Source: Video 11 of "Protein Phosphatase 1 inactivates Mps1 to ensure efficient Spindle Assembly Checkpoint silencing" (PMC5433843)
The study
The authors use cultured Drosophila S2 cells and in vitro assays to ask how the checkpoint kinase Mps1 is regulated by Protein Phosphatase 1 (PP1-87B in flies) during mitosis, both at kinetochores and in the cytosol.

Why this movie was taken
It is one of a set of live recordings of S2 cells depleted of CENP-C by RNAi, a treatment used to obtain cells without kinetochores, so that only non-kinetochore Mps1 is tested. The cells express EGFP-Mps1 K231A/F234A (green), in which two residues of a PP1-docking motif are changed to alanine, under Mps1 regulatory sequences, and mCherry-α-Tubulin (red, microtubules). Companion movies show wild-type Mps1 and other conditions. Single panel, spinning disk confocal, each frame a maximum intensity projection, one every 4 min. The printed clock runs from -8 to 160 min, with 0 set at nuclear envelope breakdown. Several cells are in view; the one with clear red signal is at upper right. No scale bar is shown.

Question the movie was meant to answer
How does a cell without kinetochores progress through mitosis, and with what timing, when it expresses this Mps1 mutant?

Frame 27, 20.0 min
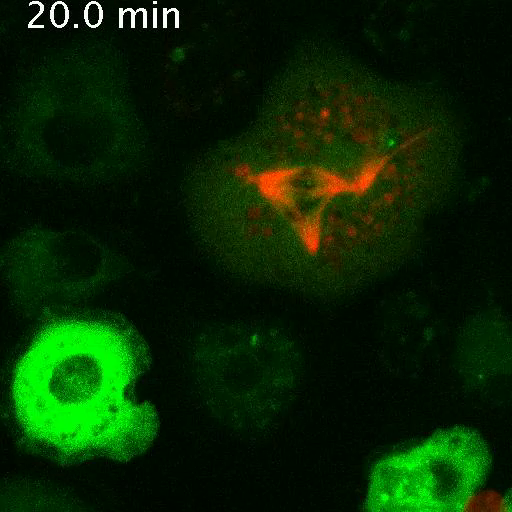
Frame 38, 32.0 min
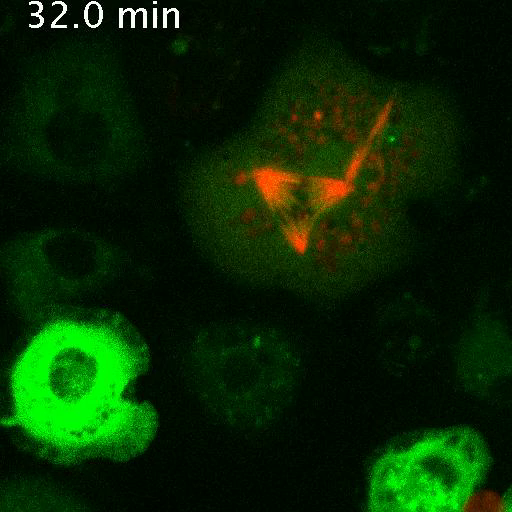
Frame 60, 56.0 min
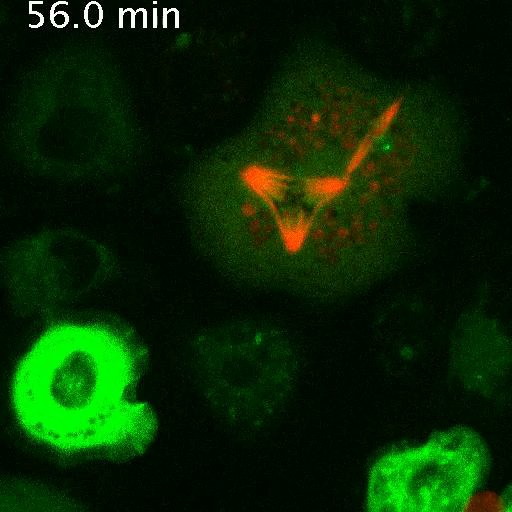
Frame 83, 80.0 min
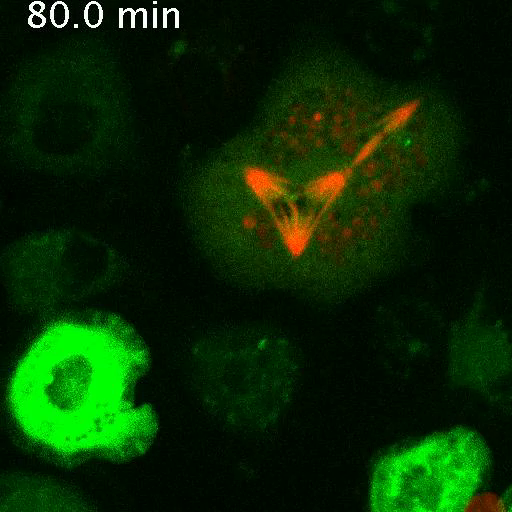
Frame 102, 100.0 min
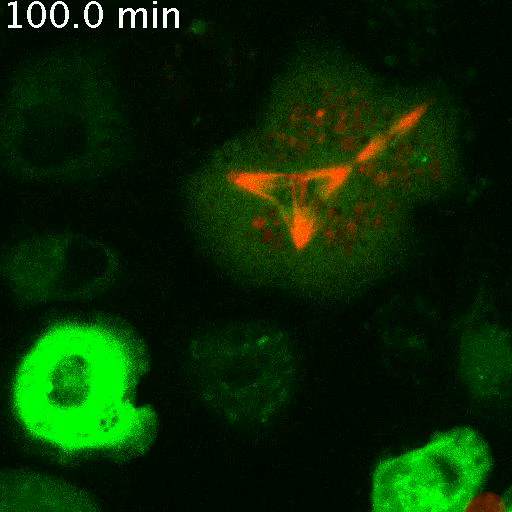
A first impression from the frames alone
Mps1-rich zone extends beyond the microtubules and lasts through the arrest. Seen: Mps1 looks mildly enriched in an area next to the bridge with few or no visible microtubules, while round tubulin-marked bodies stay outside it. Known: fly cells can keep a membranous spindle envelope that confines soluble proteins. Inference: a membrane-bounded compartment, rather than microtubule binding, may hold mutant Mps1 and other checkpoint proteins together for two hours. The 'cytosolic' checkpoint could then really be compartmental. Organelle exclusion alone raises apparent soluble signal, so this is not secure.

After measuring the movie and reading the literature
Mps1 haze lingers beyond the spindle microtubules
In one of one fly cells arrested in division for two hours without kinetochores, the checkpoint kinase Mps1 stays about 1.4 to 1.5 times brighter in a patch beside the spindle where almost no microtubules are seen, but free tubulin is raised there too and nothing yet shows that the patch is an enclosed compartment or causes the arrest.

First, what is missing: no movie has an inert GFP, an ER or envelope marker, bleaching or microtubule removal. The idea of a membrane-bounded checkpoint compartment therefore cannot be tested here, and one test that could be run came out partly against a general effect.

When a fly cell enters division its nuclear membrane opens, but organelles stay out of the area where the spindle forms. The question is whether mutant Mps1 is concentrated in that area rather than only on microtubules.

In one of one cells showing the patch, the observation holds. Above the bundle joining the left pole to the split corner lies a smooth area with almost no visible microtubules or vesicles. Mps1 is about 54-57 grey levels there, against 35-40 between vesicles and 37-42 in most of the vesicle-poor lower-left periphery. The same places were nearly equal before nuclear breakdown. Microtubules covered the spot until about 12 min, so the patch starts near 16 min. Its green edge lay about 22 px from the bundle edge and did not follow it (rho -0.23, 28 time points).

Several measurements go against a special Mps1 compartment. The halo at the left pole is almost as bright (50-54). Free tubulin is raised too (about 23 against 11-17). At equal red the excess is 12-21% over vesicle-poor cytoplasm.

Other movies limit the claim. None of four has a lasting microtubule-poor patch. All four have a raw halo. Comparing near and far pixels at equal red, an excess is clear in only one of four: Video 8, the same mutant with kinetochores, where it is 1.08-1.20 through a long arrest and gone after exit. It is absent in Video 13, mostly absent in Video 10 and inconsistent in Video 12. With one cell per condition, whether this goes with arrest, with active Mps1 or with neither cannot be told. In Video 11 bright red vesicles also bias this comparison upward.

The best reading, inferred, is the known organelle-poor spindle region, exposed because a multipolar spindle withdrew from one side. Plain organelle exclusion, weak matrix binding and a leaky membrane remain possible; a sealed membrane is doubtful because S2 electron microscopy shows gaps.

The source paper shows this cell in Figure 5C, and its supplement 1 is a blot; neither they nor the passages read describe the patch. Published work places tubulin, Mad2 and Megator in this region for about 10 min. What is left as new is Mps1 there for about 100 min, in one cell. Its fall near anaphase onset (ratio 1.44 to 1.16 from 120 to 132 min) rests on few microtubule-poor pixels.

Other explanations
1. Organelle (volume) exclusion alone raising any soluble signal: about 25% as sole cause. For: red rises too; low green in vesicle-rich fields. Against: the lower-left periphery has no visible vesicles yet is as dim as the vesicle field (37-41 vs 35-40), though ER is not imaged and the edge is thinner.
2. Sparse or out-of-focus microtubules with Mps1 bound: about 12%. For: Mps1 labels spindle bundles; maximum projection; halo in Videos 10 and 13 is largely accounted for by tubulin signal; graded halo in Video 8. Against in Video 11: low flat red, edge independent of bundle edge, lower-pole band at similar red has green 44, not 54.
3. Cell thickness or projection: <5% as sole cause. Against: nearly flat before breakdown, border at the vesicles; cell shape does change later.
4. Colour bleed or compression: <2%. Against: over 20 px wide at all time points.

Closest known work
Nearest opened: PMC6003134 (passages), S2 cell EM. Same: cell type, organelle-poor spindle region. It also summarises Schweizer et al. 2015 (not available; guessed id failed): organelles are excluded independently of microtubules, and soluble tubulin, Megator and Mad2 stay there about 10 min before spreading. Different: not Mps1, no long arrest; the EM authors find discontinuous membranes. LEFT AS NEW: Mps1 in such a region in a kinetochore-null cell, and persistence for about 100 min without visible microtubules, in one cell.
PMC6261614 (passages): fly embryo spindle matrix; Cyclin B, Polo and Ran stay enriched without microtubules, membranes excluded; states that Megator/Chromator regulate Mad2 and Mps1 spatially. Mps1 imaging not seen in those passages.
PMC4703072 (passages): Megator acts through Mps1/Mad2 in testis stem cells; reports, citing Lince-Faria et al. 2009 (not reached; a check failed on a guessed id), that Megator loss in S2 cells lowers Mps1 and Mad2 at kinetochores.
PMC9066052 (abstract only): membrane-free zone around the spindle. PMC11222656 (abstract only): tubulin concentrates in the nuclear volume of worm oocytes.

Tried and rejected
Microtubule glow as full account in Video 11. Fixed shading. Mps1-only enrichment: not established, free tubulin also raised. My earlier claim that the haze repeats in all CENP-C RNAi movies: kept only for the raw halo; at matched red it fails in Videos 10 and 13. My earlier argument that Videos 12 and 13 show the zone is not sufficient for arrest: narrowed to the raw halo. Vesicle-edge tracking was unstable. End timing retested with a red limit: fall remains, but few pixels are left. Two papers sought by guessed id were unavailable.

